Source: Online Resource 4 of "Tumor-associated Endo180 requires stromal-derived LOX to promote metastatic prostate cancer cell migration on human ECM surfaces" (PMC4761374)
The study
The authors film human metastatic prostate cancer cell lines on different surfaces (tissue culture plastic, commercial collagen, and matrices laid down by human fibroblasts or osteoblasts) and test what the collagen receptor Endo180 and matrix crosslinking by lysyl oxidase do in their migration.

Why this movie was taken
It is part of the basic comparison of three cell lines on four surfaces. It shows PC3 cells, a line from a bone metastasis in a lumbar vertebra, on wells coated with rat-tail type I collagen (50 µg/ml). The caption gives no knockdown, overexpression or drug treatment. Single panel, greyscale transmitted light, with no fluorescent marker. Cells were seeded at 2,000 per well of a 96-well plate, allowed to adhere, and filmed live at 37 °C and 5 % CO2. Stated timing is one frame every 30 min for 24 h, but this file has only 22 frames, so the real interval or span is uncertain. No clock or scale bar is visible in the frames.

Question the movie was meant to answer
How do PC3 cells move on collagen, in groups or singly, and what shape do they have while moving?

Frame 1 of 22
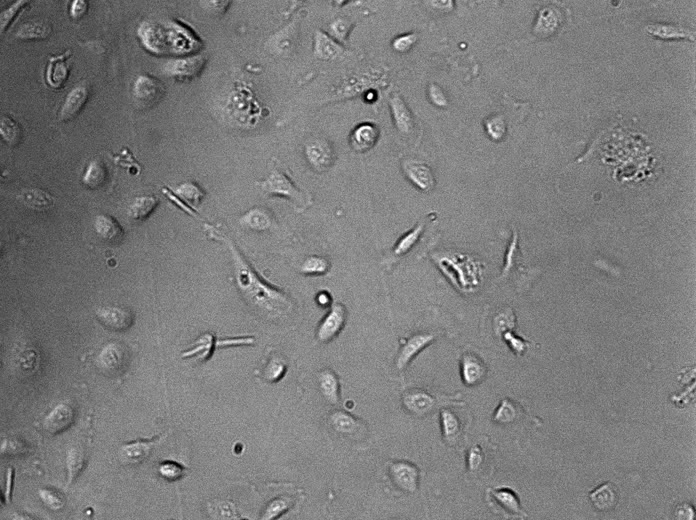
These PC3 cells have attached to the collagen and spread mostly as single cells, many already polarised but few touching a neighbour. Many have a compact oval or short-spindle body around the nucleus. Some show a faint, thin margin, probably a lamella, which transmitted light barely resolves, so their true spread area is larger than it looks. One large cell in the close-up has a broad end and a long, tapering process, a front-and-tail shape that suggests a direction of travel, though one frame cannot show movement.

On a collagen coat, cells generally grip through integrins such as α2β1, push out the front by actin polymerisation, and use actomyosin contraction to pull the body forward and release the rear. Endo180 binds and internalises collagen and can influence adhesion turnover and contractility. PC3 cells are known for weak cadherin-catenin junctions, which would favour solitary movement; the movie tests whether they do move that way, and in what shape.

The population is mixed. A few very large, flat, granular or vacuolated cells may be polyploid or stressed, and a few rounded, refractile ones could be mitotic, loosely attached or dying. The stiff, straight rods touching some cells are probably not cell protrusions, but their nature is unclear.

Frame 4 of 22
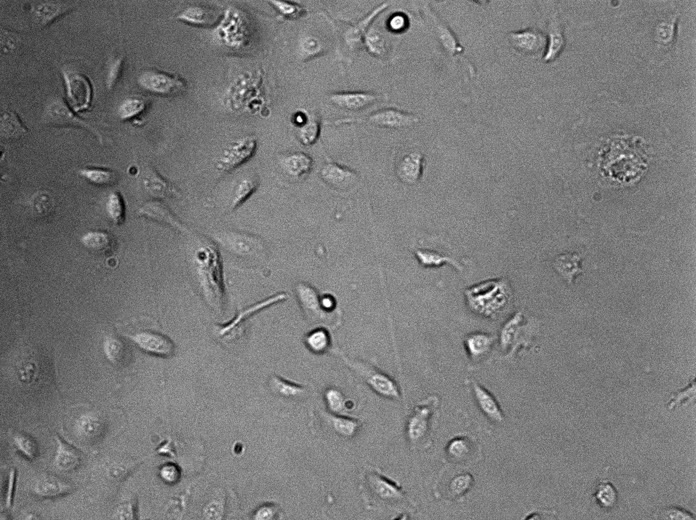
The PC3 cells are crawling as individuals: most small oval and spindle cells have changed position, heading and neighbours, often so much that a single cell cannot be matched with confidence. When they meet they do not assemble into lasting groups, consistent with weak cell-cell adhesion. Their shapes also switch between compact and drawn-out, probably as protrusion and contractile rear release fall in and out of step.

The large polarised cell corrects my earlier hint that its broad end might lead. That end flattened, then drew in, while the tip of the long process fanned out and the vacuoles shifted toward it. The cell has probably reversed its front.

Near the centre top, a round cell became brightly refractile, split into a touching pair and was gone by the next frame. This fits mitosis, with daughters readhering, though I cannot identify them. The widest granular cell, toward one side, stayed put, so motility is uneven. Some rods changed or vanished, so a few may be cell edges or carried material.

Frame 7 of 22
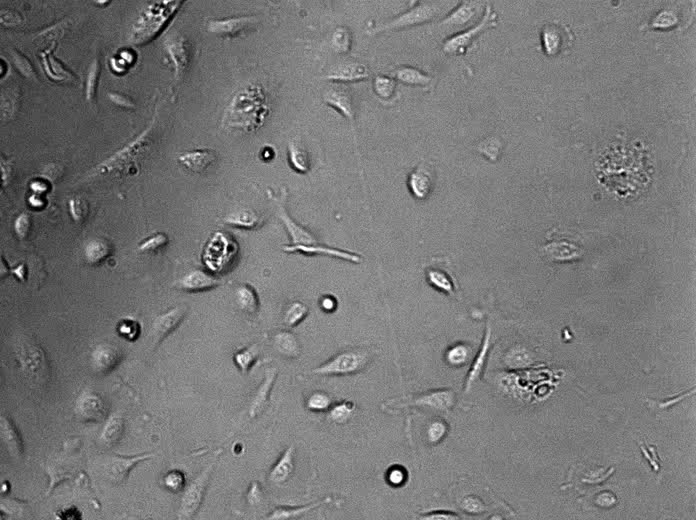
The PC3 cells keep crawling singly, and division does not make them collective. Below the centre, a round cell became brighter and rounder, then gave way to two small, touching, respread cells that drew slightly apart. They are probably its daughters, which supports my earlier reading of mitosis with readhesion. Paired round cells elsewhere also fit division. One small refractile body stayed fixed throughout, so it is more likely a dead cell or debris.

The large polarised cell pulled its body toward its fanned process, as expected after a front reversal. It then apparently lost that process and contracted into a compact, vacuole-filled oval, so the new polarity did not last; stress is possible. Another large vacuolated cell travelled well away from its start, while the widest granular cell stayed put, so large size alone does not stop migration.

The central rod swung round and shifted while cells clung to it. It is probably stiff loose material moved by their traction.

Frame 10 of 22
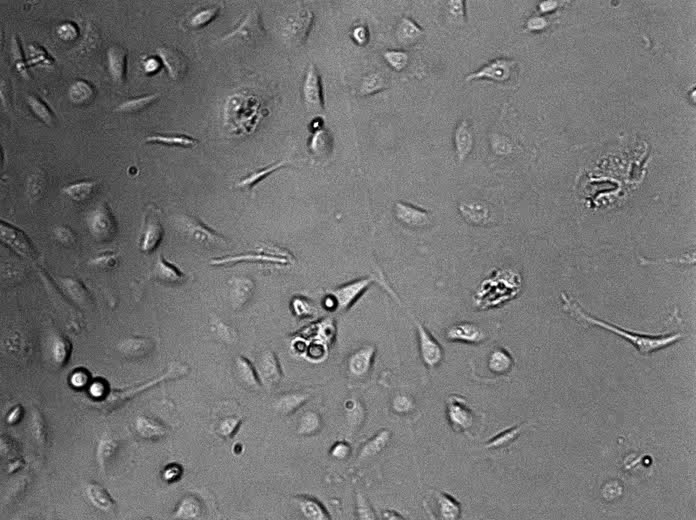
The PC3 cells still migrate singly, and a compact shape does not halt them. The large cell that contracted into a vacuole-filled oval kept travelling toward the field centre, covering several small-cell lengths while its vacuoles became larger and rounder. My earlier inference that its polarity failed to last was too strong: losing the long process did not end its directed movement. A second vacuolated cell drew in its flat margin and moved off as well. Of the two broad granular cells, the upper-left one stayed put, while the widest one stretched obliquely and crept only about a quarter of its own width. Strong or poorly released adhesion, rather than size or vacuoles, probably slows a cell.

Right of the upper centre, a cell became round and refractile, then two small, flat cells lay side by side nearby, probably respread daughters. A bright touching pair toward the left could be another division, less certainly.

Different cells straightened on or beside the central rod as it shifted further, fitting contact guidance plus traction.

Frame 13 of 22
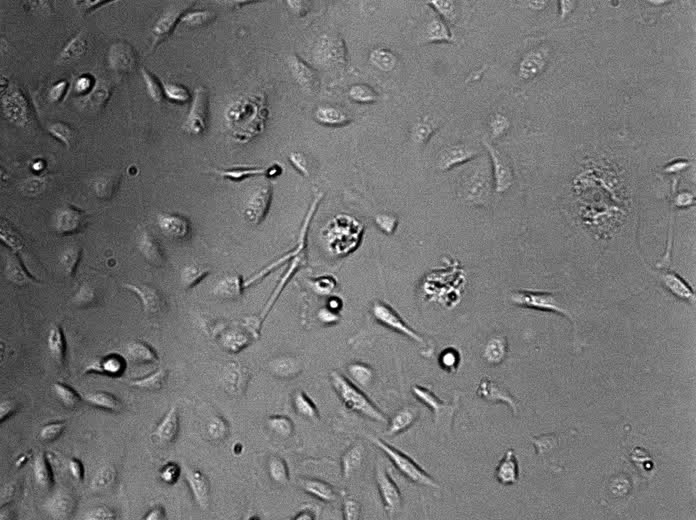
The PC3 cells keep moving singly, and several also cling to the central structure. It was a straight rod at first, then a curved strand with a cell at each end, then a figure of three thin arms, two of them ending against separate cells, one with a broad, flattened edge. End to end the arms span about twice the length of the earlier rod, so they cannot be that rod alone: drawn-out cell processes or a second fibre probably contribute. These cells share a tether without forming a group.

The two mobile vacuolated cells changed course and ended rounder, still without long tails, so their movement here is meandering rather than persistent. The widest granular cell flattened and crept nearly half its own width, while its central ridge came and went; it is slow rather than fixed.

Of the bright touching pair toward the left, one body stayed refractile throughout and shifted among neighbouring cells, so it is more likely dead or loosely attached. A second round body was beside it only in some frames, so that one could be a cell rounding and respreading. A briefly visible small bright pair left of centre may be a true division, but its daughters cannot be matched securely.

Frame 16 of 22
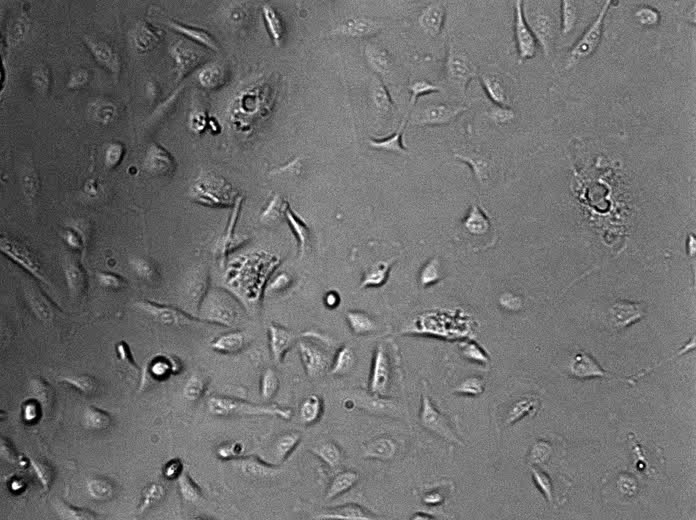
The PC3 cells stay solitary, and the two mobile vacuolated cells show that one cell can switch shape while steering. The first reversed its course, touched an arm of the central structure, stretched and flattened, then ended as a broad wedge beside it. The second moved one way, doubled back and re-elongated with a tapering end. The rounded form was therefore temporary, probably reflecting changing adhesion and contractility rather than lasting loss of polarity.

The three arms disappeared and a single straight rod, about as long as the one seen before they formed, was left with a granular cell at one end and the wedge-shaped cell at the other. That fits arms that were mostly temporary cell processes. Spindle cells lined up in parallel at the arms' site in between, which fits contact guidance, although the rod's makeup is still unclear.

Toward the lower right, a rounding cell became a refractile dumbbell and was then gone, with separate flattened cells nearby. This fits division, with daughters that do not stay paired.

The widest granular cell held its position while spreading into pointed ends, and its central ridge reappeared as a curved fold.

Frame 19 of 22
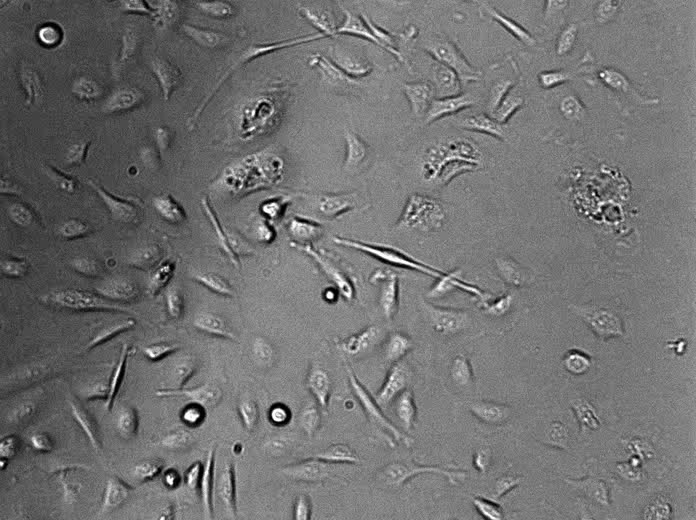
The PC3 cells still move mainly as individuals, but two again stretch into very thin spindles, as others did earlier. One near the upper margin drew out a long, curved process that lengthened slightly as its other end met neighbouring cells; another, near the centre, has a thick raised body with two tapering ends. Probably, both ends grip the collagen while contractility pulls against slow rear release. The loose touching group toward the upper right formed from converging cells and shows no shared direction, so contact is not yet collective migration.

Both mobile vacuolated cells travelled toward the upper part of the field. The first left the rod, became a smooth oblong, then broadened again; the second most likely became a crescent, though another granular cell nearby makes that match uncertain. The widest granular cell stayed in place but pulled in its pointed ends.

The rod stayed straight and kept its length while tilting, as a stiff fibre would. The cell at its upper end shrank into a dark, refractile knot and was no longer there at the end of the interval.

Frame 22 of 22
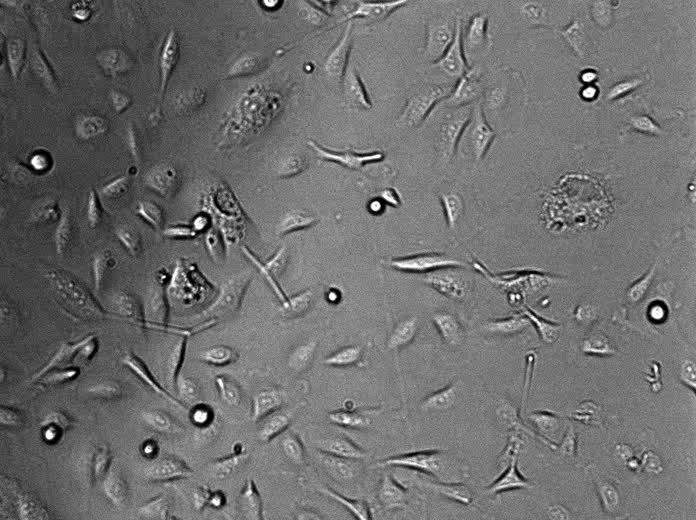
The PC3 cells end the movie as individual migrants, and contact does not hold them. The loose group toward the upper right dispersed, and a similar cluster later formed nearby, again without a shared heading. Both long spindles I described lost their stretched form within one frame, probably through abrupt rear release and recoil; a rounded, refractile cell then lay on the line of the central one. Long spindles formed again at the upper margin and near the centre, so stretching and recoil probably recur.

The crescent-shaped vacuolated cell most likely crossed toward the left in every frame, a persistent run, while the other curved downward to rods left of centre. That second cell is now about one large-cell length from where it was at frame 7, after a path roughly 14 times longer, so its wandering carried it almost nowhere. The widest granular cell drew into a rounder outline and crept about half its own width toward the left, so it is slow rather than anchored; a second granular cell, near the upper left, spread flat in place.

In the lower left, a round cell became a dumbbell and then disappeared, which fits division; its round neighbour stayed refractile throughout, so it may be arrested, loosely attached or dead. A new bright pair at the upper right could be another division.

Several separate rods now touch cells, so my tracking of a single "central rod" was insecure; their makeup remains unclear.

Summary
PC3 cells on collagen crawl by gripping the coat, extending a front and releasing the rear. In general this relies on integrins such as α2β1 (PMC4813190), actin and actomyosin, none of which is labelled here. At 30 min per frame the movie lasts 10.5 h; if it spans 24 h, each interval is about 1.1 h. Frame 1 (0 h) shows mostly separate oval or short-spindle cells. By frame 4 (1.5 or 3.4 h) most had changed place and neighbours, and one large polarised cell had probably reversed its front. By frame 7 (3 or 6.9 h) it had rounded up, yet it apparently kept travelling. Cells rounded and split at several times. By frame 22 (10.5 or 24 h) the field holds roughly 110 cells against about 65 at the start, and cells cover about 1.6 times more of it in the evenly lit part, probably through division, although cells may also have entered or spread. Long spindles came and went throughout, and touching clusters became more common as the field filled, but one cluster had dispersed. The upper-left granular cell stayed in place; the widest one crept only about its own width in the whole movie. Cells also repeatedly moved or held stiff rods.

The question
On collagen, PC3 cells move mainly singly. Most are compact ovals, short spindles or tapered wedges, and the same cell can switch between stretched and rounded forms while travelling. Frames 1, 7 and 13 show the scattered arrangement and the mixed shapes; frames 4 to 10 show shape change with travel. The loose upper-right groups in frames 19 to 22 show contact without a common heading, and the first of them dispersed. In other work PC3 cells, which lack α-catenin, also pass each other singly on flat surfaces yet move as clusters in 3D Matrigel (PMC3554680), so this answer holds for a coated flat surface. The movie answers the question partly: solitary movement is clear, but long intervals prevent secure tracking of small cells, thin margins are poorly resolved, and late crowding raises contact. It cannot test Endo180 or lysyl oxidase, or compare surfaces.

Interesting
1. Large vacuolated cells travel far while rounding and re-elongating (frames 7 to 22), whereas equally large granular cells stay put or creep. One vacuolated cell covered a path about 14 times its net displacement, so high motility need not mean persistence. Adhesion turnover, rather than size, may set motility; the vacuoles could be macropinosomes, swollen lysosomes or stress damage. Movement is fairly certain, cause is not. Dextran uptake, LysoTracker, DNA-content and paxillin imaging would help.

2. Cells attach to, line up along and apparently shift straight rods (frames 7, 10, 16, 22). The central rod keeps nearly the same length in most frames, which suits a stiff fibre such as a collagen fragment; the longer three-armed figure at frame 13 probably includes cell processes. The rods may give contact guidance and report traction. Contact is clear, identity and tracking are not. Second-harmonic or collagen staining, membrane labelling and myosin inhibition would test this.

3. Probable daughters separate soon after division (frames 5 to 7, 7 to 10 and 13 to 16), so growth may seed single migrants. Confidence is moderate, because daughters were not securely tracked and some round bodies may be dead. Histone-labelled imaging every few minutes, with α-catenin restored, could test whether weak junctions cause it.

